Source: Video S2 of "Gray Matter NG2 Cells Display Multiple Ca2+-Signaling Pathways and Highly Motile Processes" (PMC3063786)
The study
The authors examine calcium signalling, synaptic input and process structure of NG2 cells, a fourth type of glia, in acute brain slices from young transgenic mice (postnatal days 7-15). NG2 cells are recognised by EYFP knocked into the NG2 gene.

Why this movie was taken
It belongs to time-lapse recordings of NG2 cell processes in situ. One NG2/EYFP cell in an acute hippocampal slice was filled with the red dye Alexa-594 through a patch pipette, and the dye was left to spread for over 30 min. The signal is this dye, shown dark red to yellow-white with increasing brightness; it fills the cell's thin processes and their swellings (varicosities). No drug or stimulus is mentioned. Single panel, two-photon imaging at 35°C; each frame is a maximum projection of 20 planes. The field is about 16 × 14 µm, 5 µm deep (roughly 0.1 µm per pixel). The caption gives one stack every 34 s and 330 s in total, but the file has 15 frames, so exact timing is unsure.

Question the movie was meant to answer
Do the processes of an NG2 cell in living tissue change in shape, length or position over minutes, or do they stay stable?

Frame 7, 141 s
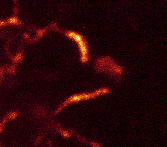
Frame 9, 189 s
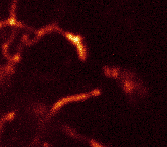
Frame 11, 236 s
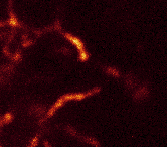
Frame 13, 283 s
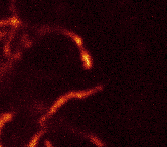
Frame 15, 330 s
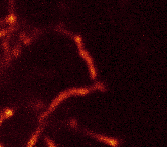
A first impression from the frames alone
A bead gathers at the arm's end, lengthens into a club, then gives way to a fast, straight, thin extension. Seen: a round bead forms behind a neck (frame 11), becomes a thick club (12-13), and one stack later the club is replaced by a thin, nearly straight strand reaching roughly 3.5-4 µm farther (14). The arm is partly shorter and thicker again in frame 15. The order (store, elongate, thin, refill) suggests that extension uses cytoplasm already at the tip, so that length is gained faster than volume. Inference: a terminal swelling could be a reservoir that precedes a burst. By the label times the speed is near 9-10 µm/min, and about 6-7 µm/min at the caption's 34 s interval, faster than the other advances noted here. The background does not predict a swelling that precedes an extension. This is one event, and a tilt into the imaged depth could imitate it.

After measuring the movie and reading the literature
Bright glial tip becomes a long thin strand
In one event, the bright club at the end of a glial process was replaced within one frame by a strand about 3.7 µm longer holding about the same dye; the source paper already shows this elongation, swelling did not predict growth at the three tips tested, and a process tilting into view could look alike.

The test the reservoir idea needs came out against it, and the test that would exclude tilt cannot be run: the file holds only maximum projections.

What is seen, in one event in one cell: an NG2 glial process ends in a bright bead (frame 11) and then a club (12-13). In frame 14 a straight dim strand runs about 3.7 µm farther, across the tip of a neighbouring arm. In frame 15 it is about 2.7 µm shorter and brighter. Frames are not repeated, shifts are at most 1.6 px and saturation is negligible.

The description needs correcting. The strand is dimmer, but its width overlaps the club's. No net dye gathers at the end. The speed is uncertain: Fig. 10B pairs frames 12 and 14 at 185 s, implying about 2.4 µm/min, whereas the video caption's 34 s gives over 6.

Does swelling predict extension? At 3 of 3 tips in two movies it does not (rho -0.08, -0.28, +0.30; all p ≥ 0.30). In 10 of 11 earlier frames the arm's tip held as much dye as just before the jump, with no comparable extension next. In Video S3 a bright tip bulb accompanies the short state.

Does length change with little change in content? In this event distal length rises 2.6-fold and dye 11-17%, falling back on shortening. In S3, one retraction of 36% leaves dye within 1%. Against this, the lower arm's distal piece loses dye as it shortens (17.0k to 6.3k), perhaps because material passes the fixed start line, which is untested. S3 dye also drifts upward. So two events agree and one does not.

Even that balance has a rival. A segment along the optical axis would look short and bright, then long and dim when it swings flat. A blurred cloud joined to the arm's end fades just before the strand appears, and other structures change focus. I put ordinary motility with redistributed cytoplasm at 55% and tilt at 37%.

The source paper already prints this elongation (Fig. 10B) and describes moving varicosities; Fig. S1 is unrelated. In cultured neurons, travelling swellings have been tied to growth bursts (PMC4805541) and, in another study, to no net gain (PMC5741660). What remains new is a rough dye balance in one elongation and one retraction. The cause is untested, and the claim covers no other NG2 cells.

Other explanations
1) Tilt or depth change: a segment lying along the optical axis or outside the 5 µm slab swings into view, perhaps with some true growth. About 37%. FOR: such a rod would look short and bright, then long and dim at similar width, as measured; a broad dim cloud joined to the arm's end in frames 5-6 falls from 16.6k (9) to 5.6k (12), 1.1k (13), 0.4k (14), vanishing just before the strand appears, so the visible end may not have been the true tip; other structures change focus. AGAINST: bend and lower arm hold position; the cloud lay at a shallower angle; planes were inspected by the authors, though for drift. Untested: single planes.
2) Reservoir that precedes and predicts a burst: about 6%. FOR: order of events and dye balance in 1 event. AGAINST: 3 of 3 tips show no link; 10 of 11 earlier frames had equal or more tip dye and none of those was followed by a step above 0.75 µm; in S3 the brightest tip bulb (frames 12-15) goes with the short state and no extension.
3) Display, gain, splice or an unrelated process abutting the arm: about 2%. Strand continuous from the bend, bend dye unchanged from 13 to 14 (5.6k, 5.5k), no splice or saturation.

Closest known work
PMC3063786 (source; opened): the same elongation, and moving varicosities; lacks dye balance and reversal. Nearest outside paper opened: PMC4805541: in cultured hippocampal neurites, travelling actin waves carry a volume increase, and about 90% of outgrowth at DIV1 coincides with wave arrival; same idea, but neurons, many events, and a microtubule mechanism. PMC5741660 (opened): in 126 cultured neurites, waves enlarge the growth cone and bring transient retraction, with no positive link to outgrowth; counter-evidence. PMC9151716 (opened): cultured OPCs extend and retract filopodia and veils; no swelling-extension sequence in the passages read. PMC8806189 (only its abstract and a word search with no match): Müller glial process extensions and retractions. PMC3807738 not available. Left as new: only a rough dye balance in 1 elongation and 1 retraction. Searches (13, 14, 21-23, 25, 26, 32, 33) see titles and abstracts only.

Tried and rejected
Polygon totals for the arm mix in the proximal arm: replaced by band integration. First traced totals (18.2k vs 14.2k for frames 14/13) include the crossing: redone with it filled. Thinning by width: ranges overlap. Automatic S3 tip finder failed in frames 1, 13, 14: replaced by tips placed by eye. Fig. 10B left as frame 13: the faint cloud, dim junction and club shape match frame 12. Fig. 10C/D against S3 suggests a different interval again, so no clock is certain. Tip dye as predictor of extension: tested at 3 tips, no link; steps are few and tips partly hand-placed, so a weak link could be missed.

